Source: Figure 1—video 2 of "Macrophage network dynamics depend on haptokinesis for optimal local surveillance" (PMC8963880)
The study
The authors embed mouse bone marrow-derived macrophages (BMDMs) in 3D matrigel and film them, altering integrin adhesion or the actin cytoskeleton to test the effect on single cells and on macrophage populations.

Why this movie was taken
It is part of the basic description of random motility, with no attractant gradient added. Three parts are separated by title cards. Part 1: WT, Tln1−/− (no talin-1, an integrin activator), Itgb2−/− (no β2 integrins) and Itgb1−/− (no β1 integrins) BMDMs; phase contrast, 20 h, one image per 15 min. Part 2: WT and talin-1-deficient BMDMs expressing Lifeact-GFP (labels F-actin; signal shown as a glow heatmap); confocal, 10 min. The caption says Vav1-iCre was used for the deletion, but the methods list Cx3cr1-CRE. Part 3: control (left) and CK-666 (right; Arp2/3 complex inhibitor, 100 µM); phase contrast, 20 h. Panel layout of parts 1 and 2 and scale are not known here.

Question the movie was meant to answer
Do cell shape, protrusions and movement differ between these genotypes and treatments, and if so how?

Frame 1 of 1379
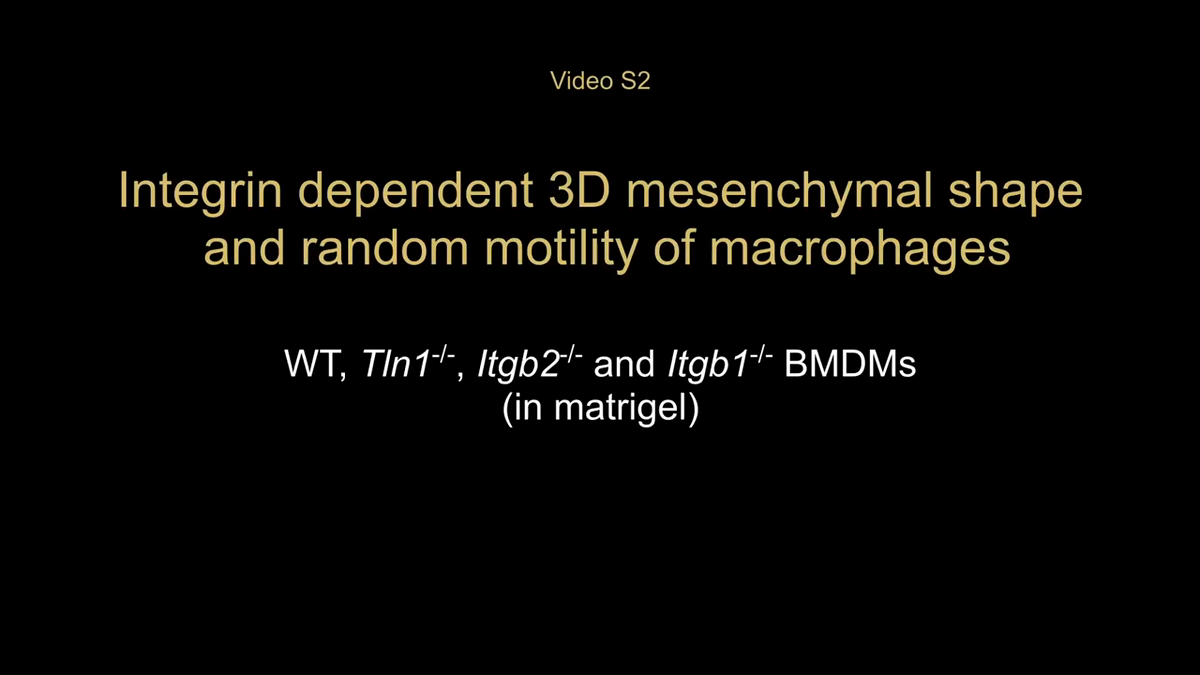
Bone marrow-derived macrophages embedded in matrigel, a laminin- and collagen IV-rich basement membrane gel, must move through a surrounding matrix rather than over a flat surface. In mesenchymal migration, as known from other cells, Arp2/3-branched actin pushes out protrusions, integrins anchor them to matrix, and actomyosin pulls the body forward and releases the rear. Talin-1 binds integrin β tails, switches the receptors to high affinity and couples them to actin, so its loss should disable most integrin classes at once. The single knockouts split that function: β1 integrins include the main laminin and collagen receptors, while β2 integrins are leukocyte-specific and bind ICAMs, complement fragments and other ligands. If β1 carries the grip on matrigel, Itgb1−/− cells should resemble Tln1−/− cells more than Itgb2−/− cells do. Leukocytes such as dendritic cells can migrate in 3D without integrins, by an amoeboid mode, so lost adhesion need not mean lost movement. With no attractant gradient added, the test is of intrinsic, random motility.

No cell is visible yet: this frame is a title card naming the four genotypes in matrigel. Its heading, "Integrin dependent 3D mesenchymal shape and random motility", is the authors' conclusion, which the coming frames must support; the starting state of the cells is still unknown.

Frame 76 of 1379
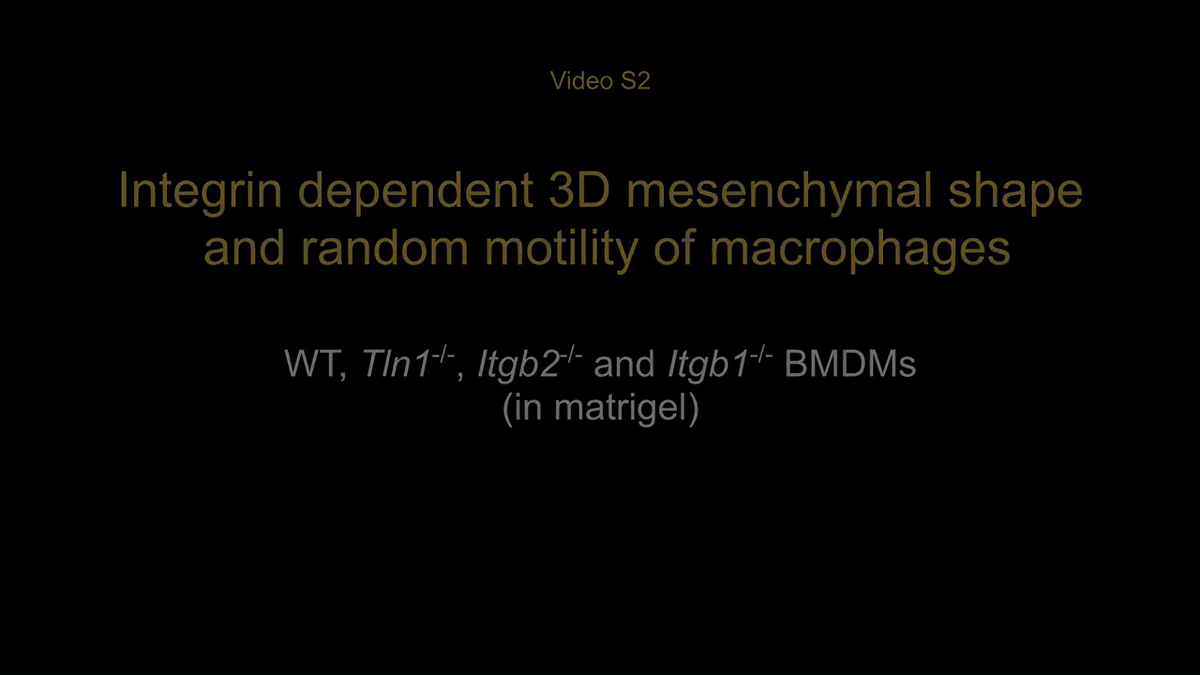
The macrophages have still not appeared: the same title card is fading out, so no cell behaviour, and no experimental time, can be read from this interval. The predictions about talin-1, β1 and β2 integrins stand untested.

When the cells appear, shape and displacement need to be judged separately. Macrophages that grip matrigel through integrins should stretch into elongated bodies with long, branched protrusions that hold their position while the body is pulled along. Cells without that grip would probably round up, with short protrusions that fail to hold, yet could still move by squeezing or pushing against the gel. At one image per 15 min, phase contrast can follow the path of a cell body and the life of a long protrusion, but will miss fast blebs or ruffles that form and retract between images; the Lifeact-GFP recordings in part 2 are better suited to those.

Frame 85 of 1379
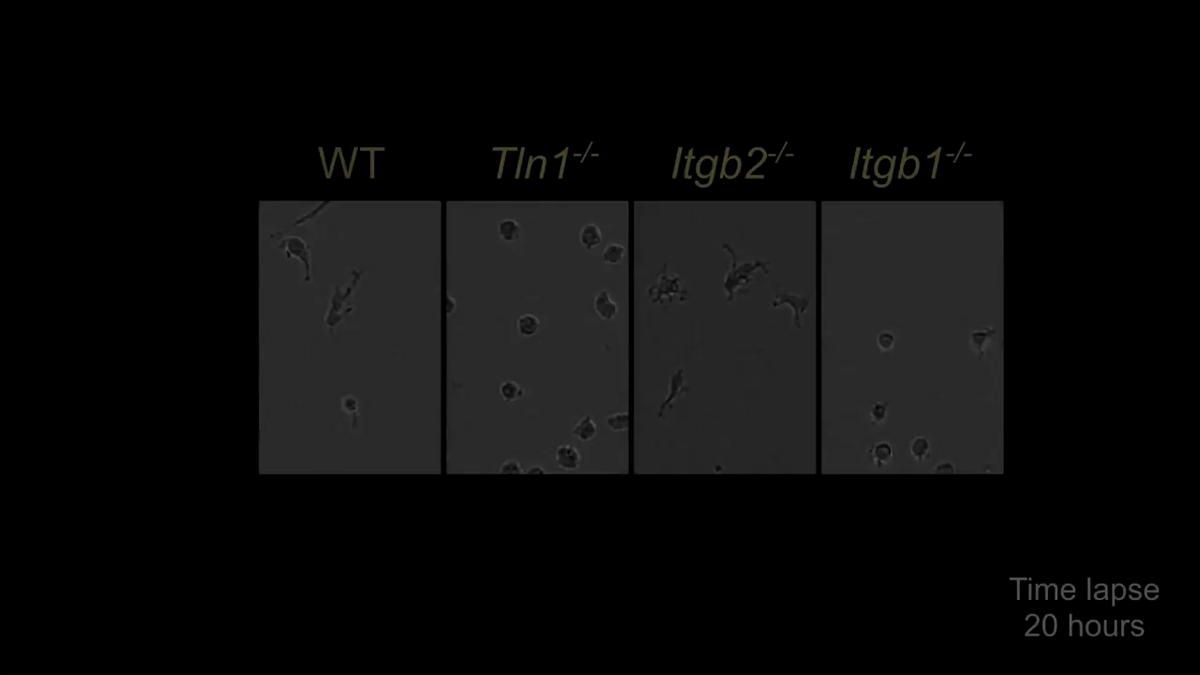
Integrin grip already separates the macrophages by shape when they first come into view, and the split follows β1 rather than β2. WT cells are stretched along one axis with drawn-out ends, although one keeps a small round body with a single thin process. Itgb2−/− cells are likewise elongated or branched, with several processes. Tln1−/− cells are mostly round, with only short bumps at the edge, and most Itgb1−/− cells look similar, apart from one angular cell with short points.

This fits the prediction that talin-1 acts mainly through β1 integrins here. Without that link, actin can probably still push the membrane out, but a protrusion cannot hold the matrix and bear the tension that stretches the body, so cortical contraction keeps the cell round. Few cells are shown per genotype, and a round cell could also be unhealthy. This is a starting state: movement remains untested.

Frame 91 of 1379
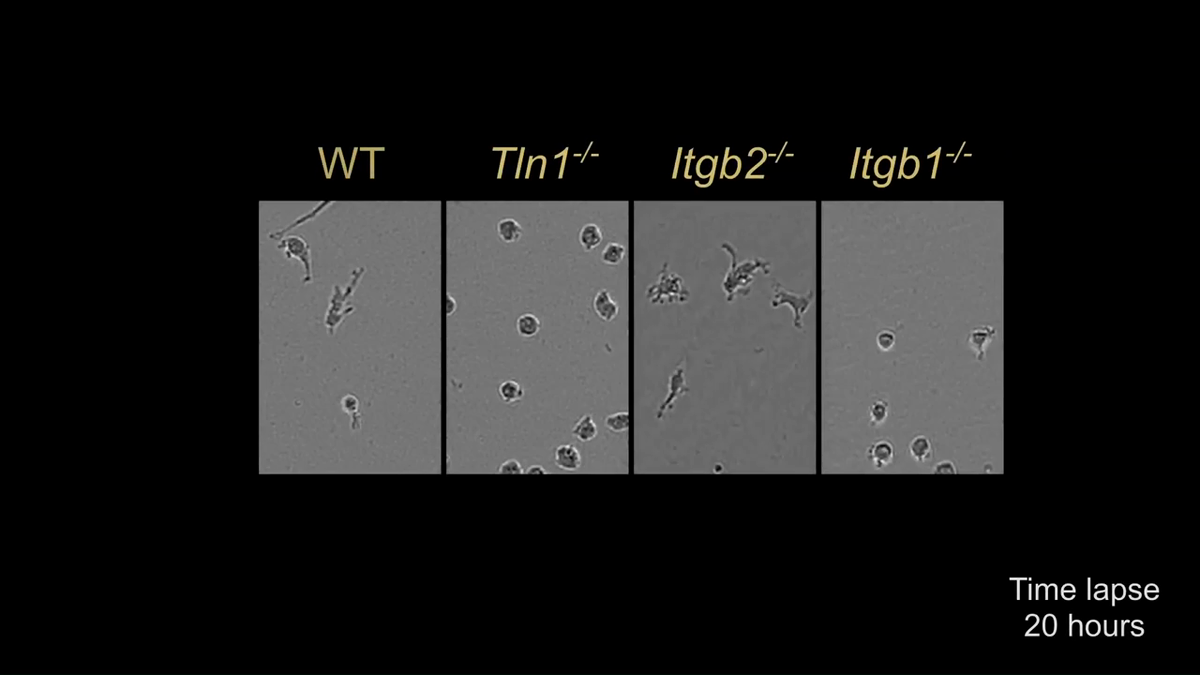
No macrophage has moved or changed shape. The recording is still fading in on its opening image, so this interval says nothing yet about motility.

The clearer view does refine the starting state. WT macrophages sustain long, thin extensions: one crosses the corner of the field and probably belongs to a cell largely out of view. Itgb2−/− cells hold several processes at once, including one star-shaped cell, so β2 integrins are not needed to build or keep them.

Tln1−/− and Itgb1−/− cells are not smooth spheres. Several carry small knobs or points, and the angular Itgb1−/− cell has a few short processes. Losing this adhesion therefore does not abolish surface protrusion, but the protrusions stay short, as expected if actin pushes without a firm hold on the matrix. Whether the knobs are actin-driven or pressure-driven blebs cannot be told from one phase-contrast image. The irregular outlines make simple cell death less likely, but do not exclude it.

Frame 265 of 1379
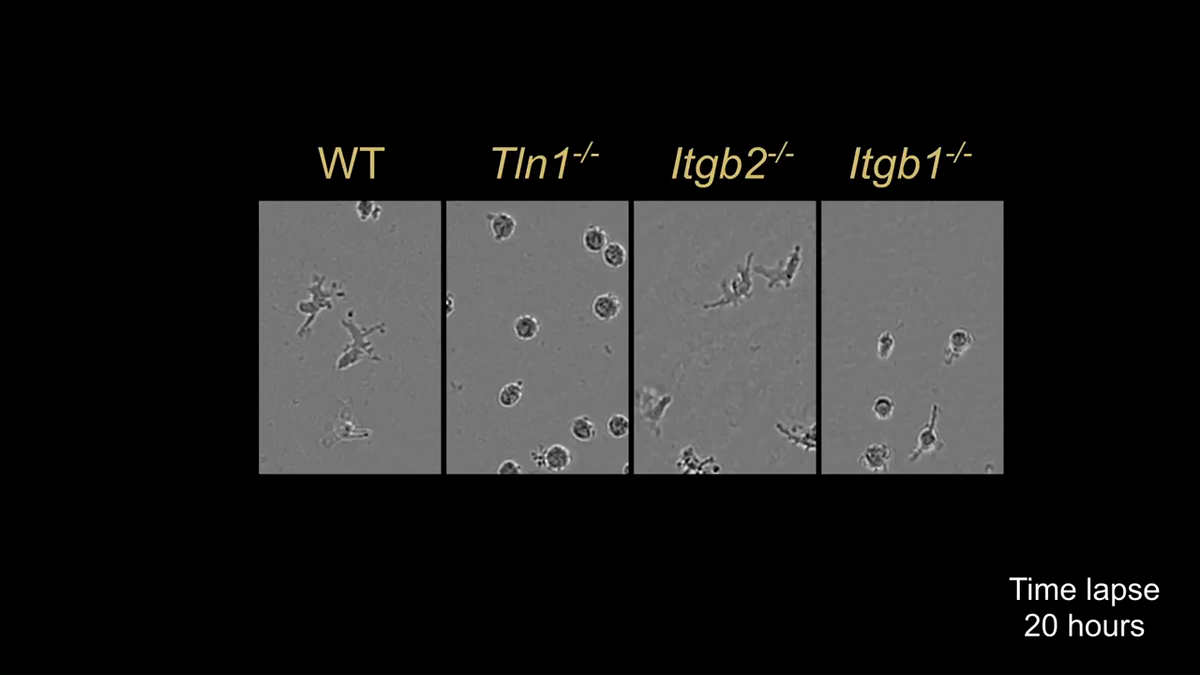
Integrin grip now separates the macrophages by movement as well as shape. WT and Itgb2−/− cells travel several body lengths, entering and leaving the field while they repeatedly extend, branch and retract processes; one WT cell briefly spans much of its field with two very long extensions. β2 integrins are therefore dispensable for this motility. A faint track persists in the gel along the route of an Itgb2−/− cell, perhaps matrix deformed by traction or opened by proteolysis, or a residue of the trailing end.

Tln1−/− cells barely leave their starting places, yet their knobs keep appearing and changing. That activity argues against cell death and suggests that protrusive force is produced but not converted into traction. No efficient amoeboid rescue appears here. Most Itgb1−/− cells also stay put, but one near the lower edge goes from round to stretched, with a long process, without moving far. The β1 phenotype thus looks milder than talin loss, possibly through other talin-dependent integrins or incomplete deletion.

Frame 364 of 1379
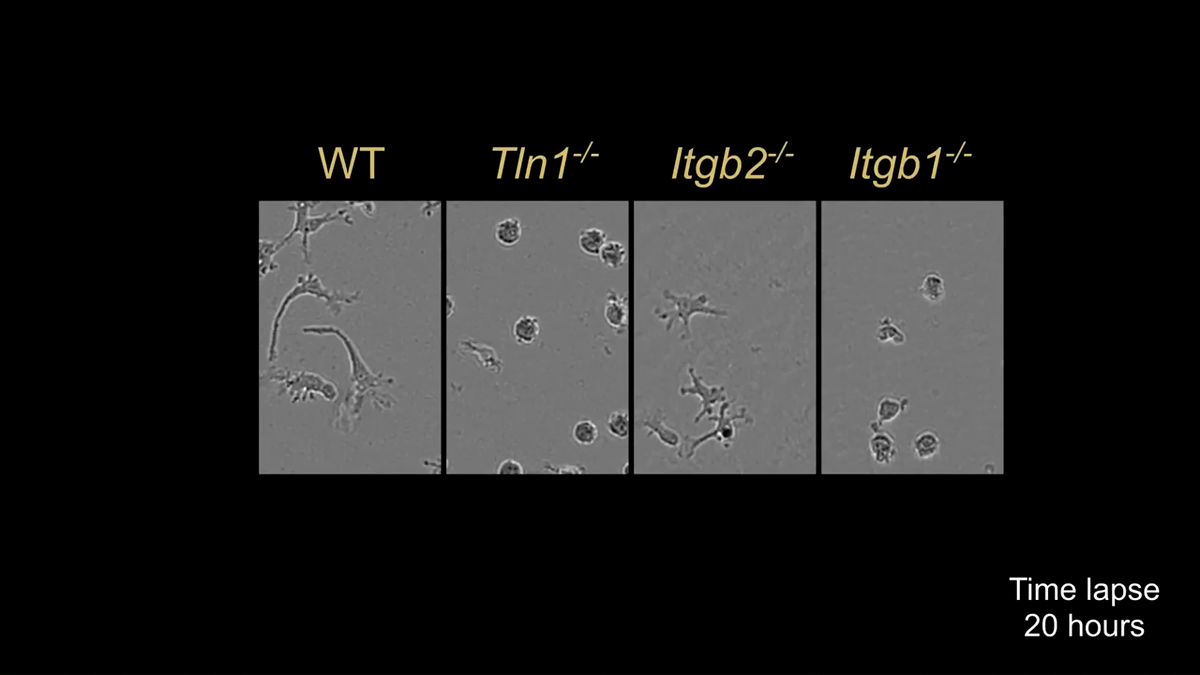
WT macrophages remain strongly polarised and motile: at the end of this interval, two carry a long, smooth, curved process on one side and a broad, finely branched edge on the other. The branched edge is probably the protruding front and the long process a rear still held by the matrix, although direction cannot be read from shape alone. Itgb2−/− cells keep moving and remodelling several processes, so β2 loss still spares the whole cycle.

Most Tln1−/− cells stay round and in place, but the earlier picture needs qualifying: one loses its round form, becomes thin and irregular, and shifts about two cell diameters, while a neighbour briefly extends a short process. Incomplete deletion, talin-independent movement or failing health could each explain this exception. Among Itgb1−/− cells, the stretched one rounds up again, while another extends points, moves two to three diameters and rounds up. A third, round and fixed until now, sends out a process near the end, slides about two diameters along it and returns to its starting place within about 1.5 h. β1-deficient cells can therefore polarise and advance, but these cells do not sustain it.

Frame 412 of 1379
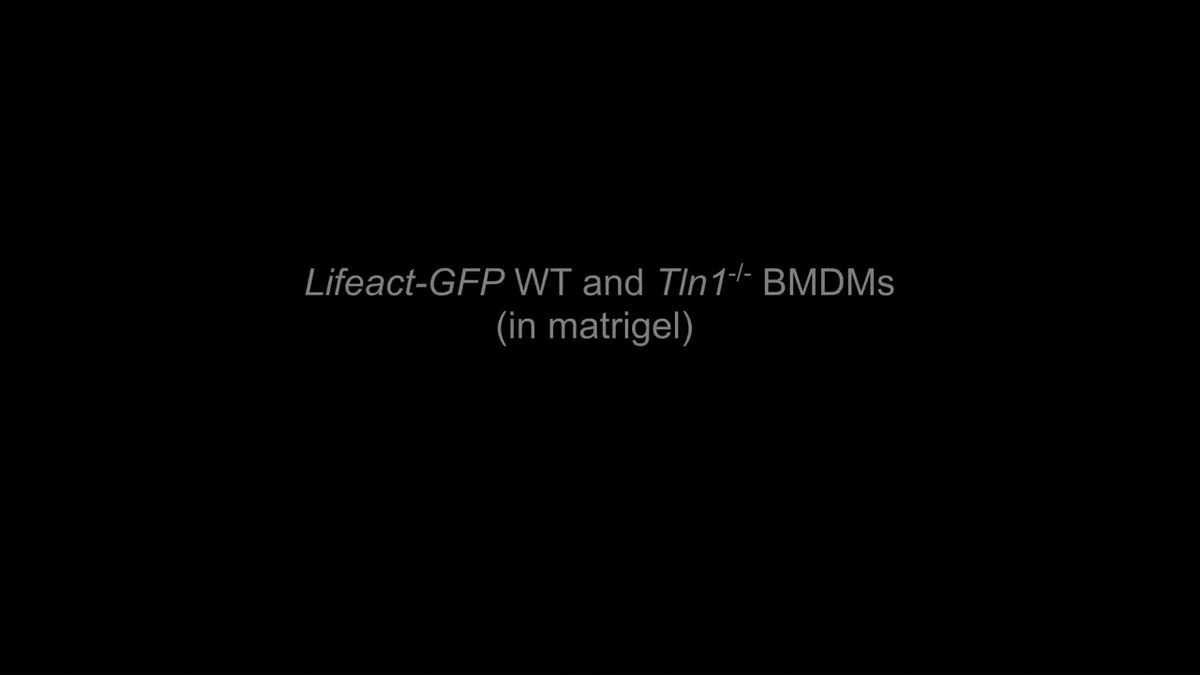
The macrophages made no further move: the first recording holds its last image while it fades, so the stillness is not a pause in migration. Part 1 therefore ends with WT and Itgb2−/− cells still branched or elongated, and most Tln1−/− and Itgb1−/− cells compact with short protrusions.

The next card introduces Lifeact-GFP WT and Tln1−/− cells, which can address what phase contrast left open: whether the knobs on talin-deficient cells are built by actin. If they are, F-actin should fill them as they extend. Pressure-driven blebs, as known from other cells, swell out with little F-actin and acquire a cortex only afterwards. If talin loss mainly breaks the link between actin and matrix, Tln1−/− cells should still assemble F-actin at dynamic edges but fail to stabilise long protrusions. Ten minutes suits protrusion dynamics, not the displacement seen over 20 h, and signal strength also depends on reporter expression.

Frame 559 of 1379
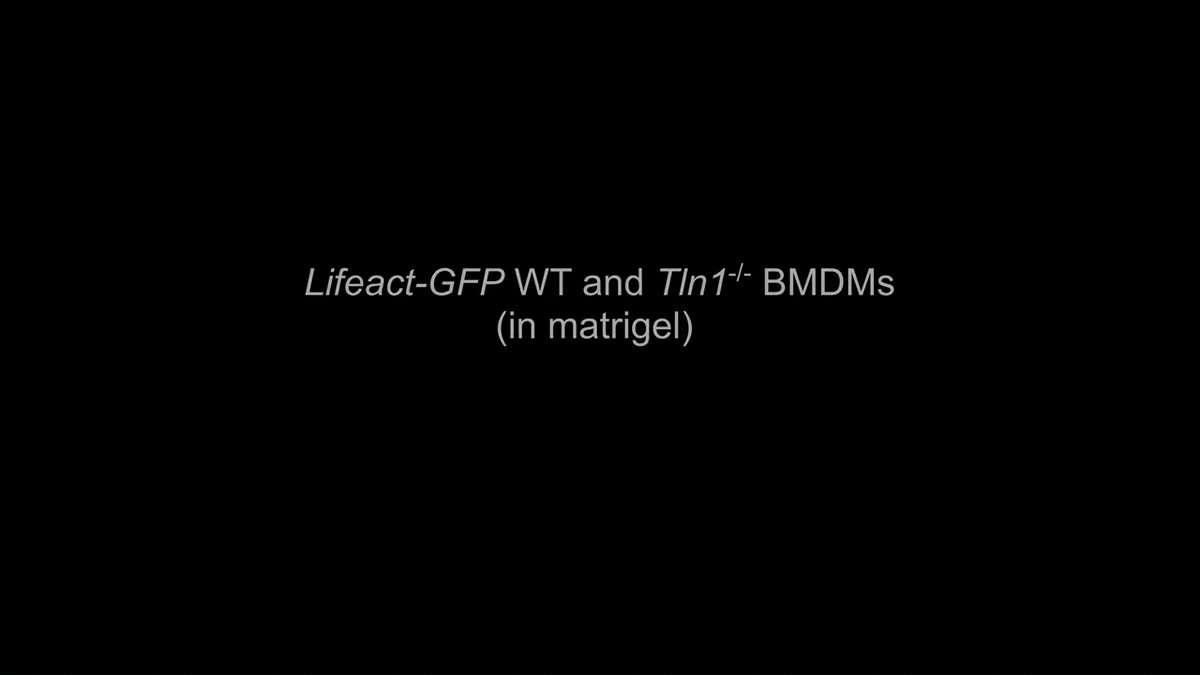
No macrophage is in view: the Lifeact-GFP title card only brightens and begins to fade, so no experimental time passes and the origin of the knobs on Tln1−/− cells remains open.

When the cells appear, the safest reading will come from where F-actin lies within each cell. Lifeact binds actin filaments but also leaves some free probe in the cytoplasm, so a thick, rounded cell can look bright without holding more F-actin; a sharp enrichment at an edge or tip is better evidence of local assembly. If talin also helps to position actin assembly, by letting integrin adhesions signal to its regulators, Tln1−/− cells might spread F-actin around the cortex instead of concentrating it in one or a few protrusions. If it acts only as the mechanical link, they should still form focused, moving actin patches that fail to hold.

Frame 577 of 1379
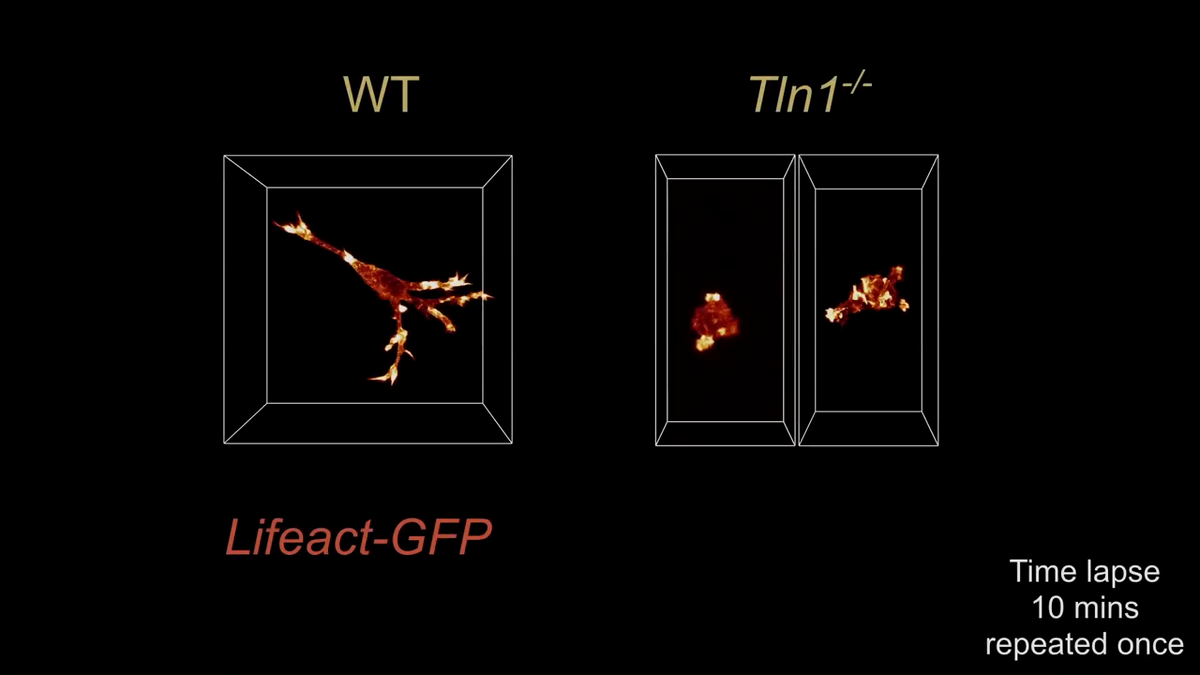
Talin-1-deficient macrophages can still concentrate F-actin locally, so talin is not strictly needed to focus it. In the rounder Tln1−/− cell, Lifeact-GFP is strongest in stubby knobs at opposite ends of a dimmer body. The other is irregular, with F-actin in its short protrusions but also in patches over the body, so its distribution is less focused. F-actin-filled knobs make purely pressure-driven blebs less likely, but a bleb that has already regained its cortex could look the same; their growth must show which.

The WT cell spreads F-actin-rich, spiky branches from one side of a dimmer body and a single long process from the other. That process also ends in a forked, F-actin-rich tip, so in this cell it need not be a passive trailing rear, as I suggested for similar shapes in part 1.

The cells hold still while the recording fades in, and three cells are too few to generalise.

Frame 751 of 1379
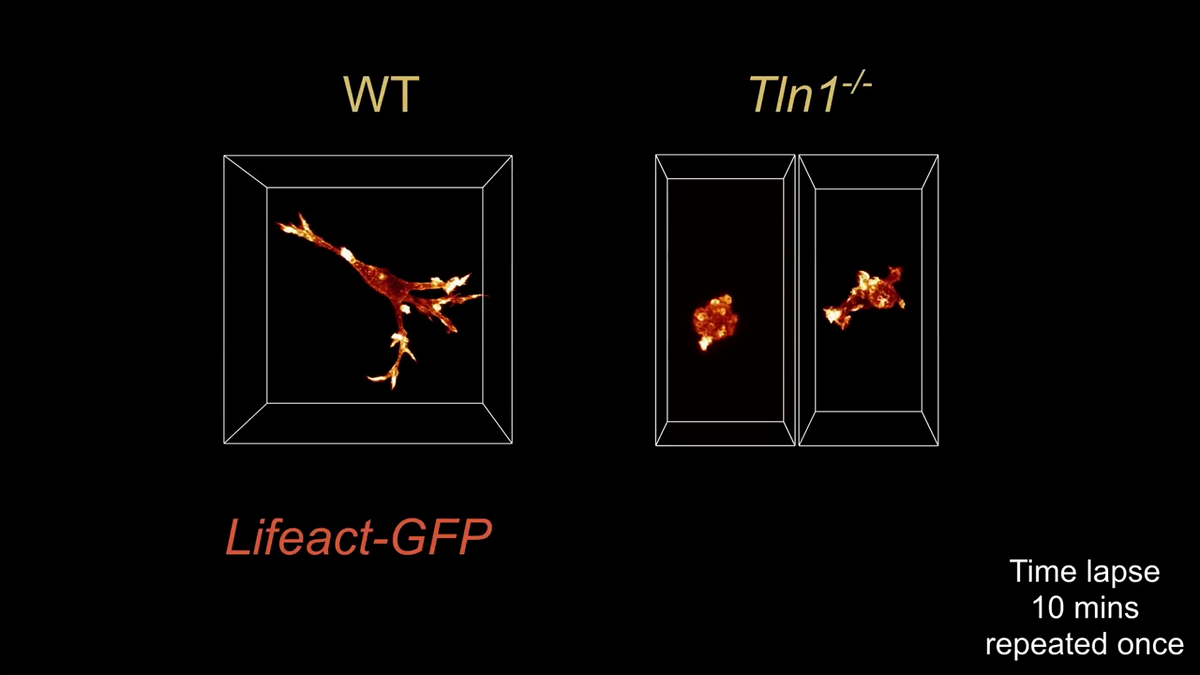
Talin-1-deficient macrophages keep assembling and dismantling F-actin-rich protrusions, but they do not turn them into long, stable arms. The rounder Tln1−/− cell loses its two-ended arrangement: F-actin spreads into several small knobs around the cortex, and these shrink and reappear at new sites within the 10 min. The focusing I noted there was therefore transient. The other Tln1−/− cell keeps a short arm while F-actin patches rearrange along its body and tips, so polarity is not lost in every cell.

The WT macrophage remodels forks and F-actin patches at its tips, yet its main branches hold their places. Talin thus probably matters less for actin assembly than for anchoring protrusions long enough to mature.

At least one knob forms as a bleb would. Beside an F-actin-rich knob of the rounder cell, a smooth bulge dimmer than the cell body appears, then fills with F-actin over the next minute or so. In other cells, blebs expand in 10–30 s and rebuild a cortex before retracting over 1–2 min (PMC4632591); with one image about every 30 s, others could be missed, and actin-driven growth at other sites remains possible. The sequence restarts late in this interval, so the return to the earlier arrangement is replay, not recovery.

